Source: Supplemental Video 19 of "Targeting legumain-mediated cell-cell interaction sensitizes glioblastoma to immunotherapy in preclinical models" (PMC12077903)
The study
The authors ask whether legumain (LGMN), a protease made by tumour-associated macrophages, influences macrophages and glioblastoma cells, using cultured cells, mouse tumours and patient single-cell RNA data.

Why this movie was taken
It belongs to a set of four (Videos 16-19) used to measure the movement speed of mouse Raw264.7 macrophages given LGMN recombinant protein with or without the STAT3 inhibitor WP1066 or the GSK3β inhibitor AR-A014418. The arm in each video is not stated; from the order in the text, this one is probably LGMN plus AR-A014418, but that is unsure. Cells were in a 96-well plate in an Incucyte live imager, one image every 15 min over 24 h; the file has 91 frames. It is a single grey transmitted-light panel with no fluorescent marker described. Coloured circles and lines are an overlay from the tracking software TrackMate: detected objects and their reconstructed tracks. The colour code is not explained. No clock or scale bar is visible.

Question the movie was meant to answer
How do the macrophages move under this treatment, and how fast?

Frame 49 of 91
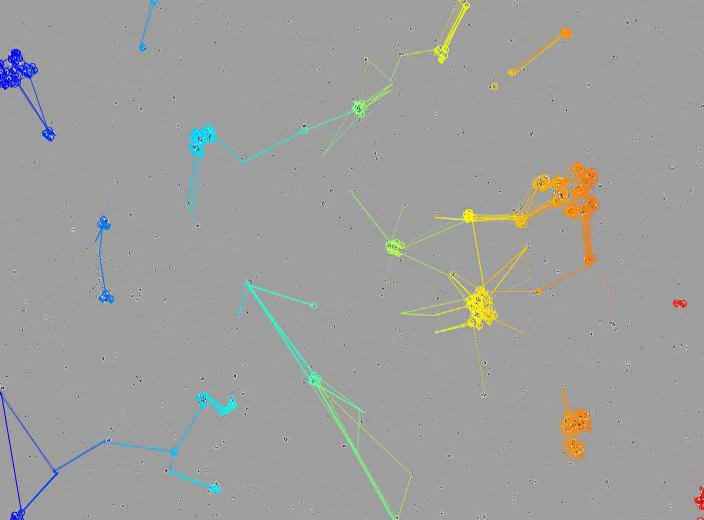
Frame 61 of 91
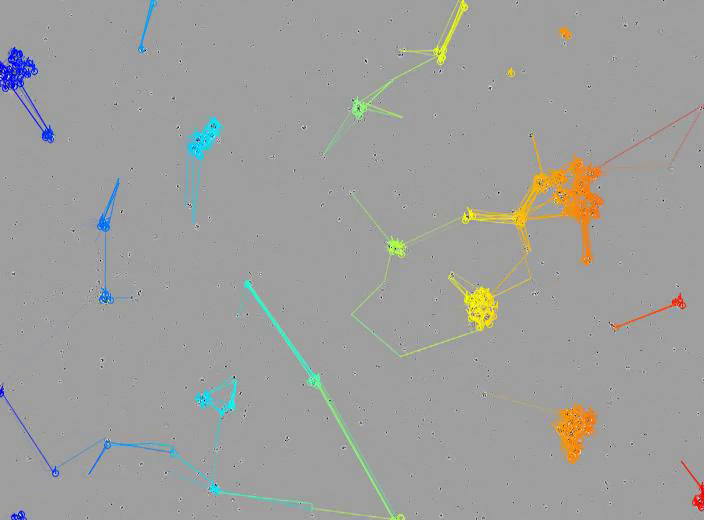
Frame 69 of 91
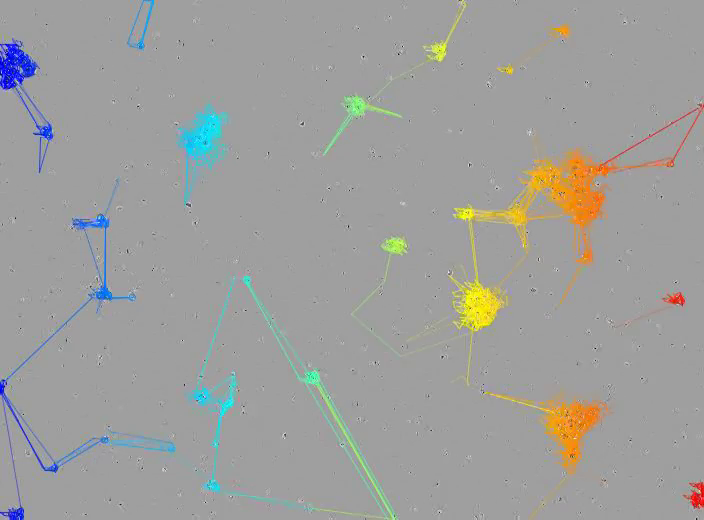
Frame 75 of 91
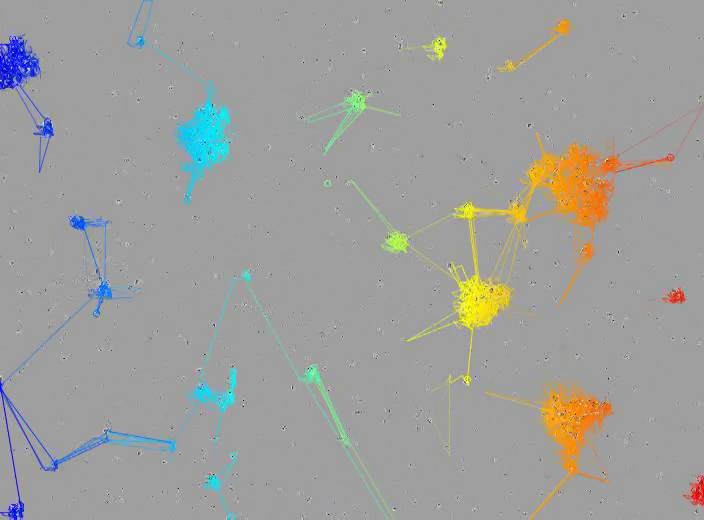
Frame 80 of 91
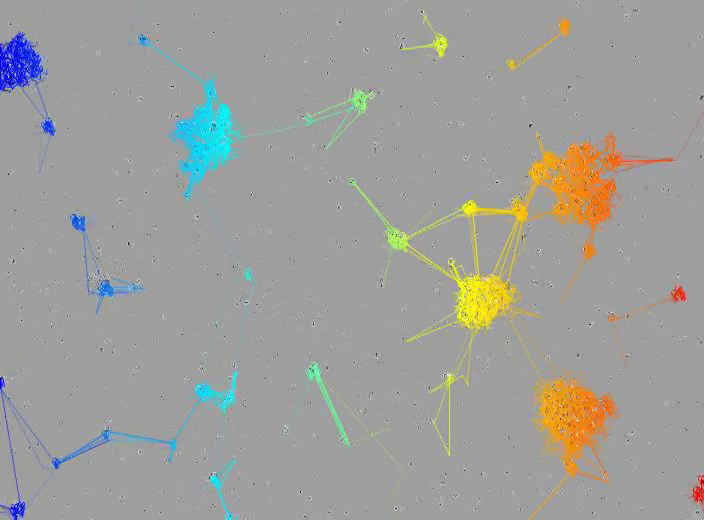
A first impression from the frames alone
Only groups that are already multicellular expand; isolated macrophages barely change. Seen: the lower-right, central and upper-left clumps become broad masses filled with separate detections. The isolated cell beside the central clump, the one at far right and the small left-hand groups keep about the same footprint to the end. Known: RAW264.7 cells usually divide about every half day or a little longer, so most singles should have become at least two to four cells over 22.5 h. Inference: growth, survival or spreading may depend on having neighbours, through contact or a locally concentrated autocrine factor, or the singles may be arrested or dying cells. It is not simply a uniform proliferation rate. Track scatter exaggerates area, and detection may undercount flat singles.

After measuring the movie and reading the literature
Only some macrophage groups expand, mostly bigger ones
In six films of cultured mouse macrophages, about half of the larger groups (10 of 21) spread at least threefold in a day but almost none of the small ones did (1 of 31), yet groups of similar starting size had opposite fates, so the films do not show that neighbours are needed for growth.

The decisive test, nuclei counted per starting group with a viability dye, cannot be run on this film: a TrackMate overlay hides the cells. What follows concerns overlay footprint.

The contrast that the first reader saw is there. The upper-left, lower-right and central clumps enlarge about 14-, 9- and 7-fold, whereas the far-right, green and left-hand groups change by less than twofold. It is general: in this and five other Raw264.7 movies, 1 of 31 groups starting under 300 px expanded threefold, against 10 of 21 larger ones, in the same direction in every movie. Within-movie permutation and four segmentation settings keep the trend (p=0.0002-0.004), although the small-group count moves between 0/29 and 6/35. No link to one treatment is visible.

The stronger wording fails. Eleven of 21 large groups did not reach threefold. Among groups of 200-620 px, four of 17 expanded six- to thirteen-fold and eleven stayed at or below 1.4-fold. One Video 17 group began with about four detections and became a broad sheet. Several supposed single cells carry two to five detections. Size predicts fate but does not settle it.

Footprint is also not proliferation. Much enlargement comes late, from about frame 60-70 in most movies, with area doubling under 6 h in nine of 11 growers. That is quicker than a cycle of about half a day (established knowledge), so loosening of compact groups or extra detections must add to division, if the stated interval is right (inference).

My best account is mixed fates between groups: some are dividing when filming starts, and are therefore larger; others are arrested, poorly attached or dying. The evidence for dying is weak. A few static groups sit among specks, but speck density did not differ reliably between static and growing groups (p=0.11). A rough model of independent cells predicts 13-25 expanding small groups, far more than seen, so fate is shared within groups or depends on group size. Those cannot be separated here, and a neighbour effect stays possible at about one in four. Its cause, contact or secreted factor, is untested.

The source paper plots speed (Fig 2B; Supplemental Fig 1G-H) and bulk proliferation (Supplemental Fig 2), never growth by group. The nearest known work shows that contact improves survival and division of human embryonic stem cells in one dish; breast cancer cells grow faster from higher starting numbers. What is left as new is a footprint trend in one macrophage line.

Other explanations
1. Neighbour-dependent growth or survival (contact or local autocrine factor), about 25%. For: size trend in 6 of 6 movies, surviving within-movie permutation and four settings; independent-cell null fails; dying-group rival not supported by the speck test. Against: size-similar groups diverge; a roughly four-detection group expands 13x; 11 of 21 large groups fail to reach 3-fold. Mechanism wholly untested: no conditioned medium, density series or contact scoring.
2. Overlay measurement as the main cause (more detections per cell, compact piles undercounted at the start, track scatter), about 20%. For: area doubling too quick for division; jitter; fixed-size circles; small-group rate moves from 0/29 to 6/35 with segmentation settings. Against: enlarged clumps at frame 91 are filled by separate detections; small groups in the same fields do not inflate.
3. Migration and merging of singles into clumps, about 5%. For: some groups merge in Videos 18 and 1. Against: the small groups inspected stayed near their positions.
4. An effect of LGMN or an inhibitor: unlikely, same direction in 6 of 6 movies.

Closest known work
Nearest, PMC4110749 (opened, passages): time-lapse of human embryonic stem cells; cells in contact with others survive and divide more than isolated cells in the same dish, and few founders form robust colonies. Same: within-field contrast and heterogeneous founders. Differs: stem cells, single-cell tracking, division and death scored directly.
PMC6695196 (opened, passages): BT-474 cells at 1-20 per well in an Incucyte; net growth rises with starting number. Differs: exact counts per well, cancer cells.
PMC8923455 (opened, passages): autocrine model of the Allee effect fitted to glioblastoma growth. Differs: whole-well density, not clumps.
PMC6856116 (abstract only): per-colony growth curves of mesenchymal stem cells.
Left as new: only a footprint-level size trend in RAW264.7 groups. No paper on this surfaced in seven searches, which match titles and abstracts only, so absence is weak evidence.

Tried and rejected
Single-frame footprints were inflated by track bundles; replaced by persistence over a window. One region box (left2) returned zero throughout and was dropped as misplaced. A changed imaging interval after about frame 62: no lasting fall in background correlation, not excluded. Debris around static groups as evidence of dying: impression from selected groups not upheld as a general rule (p=0.11). Pooled Fisher test ignores clustering by movie; within-movie permutation added. Cell or nuclear counts not possible; ring counting not attempted because of overlap. Magnification unknown, so areas stay in pixels. The independent-cell null assumes 50 px per cell and a fixed fold, so it is a rough guide.

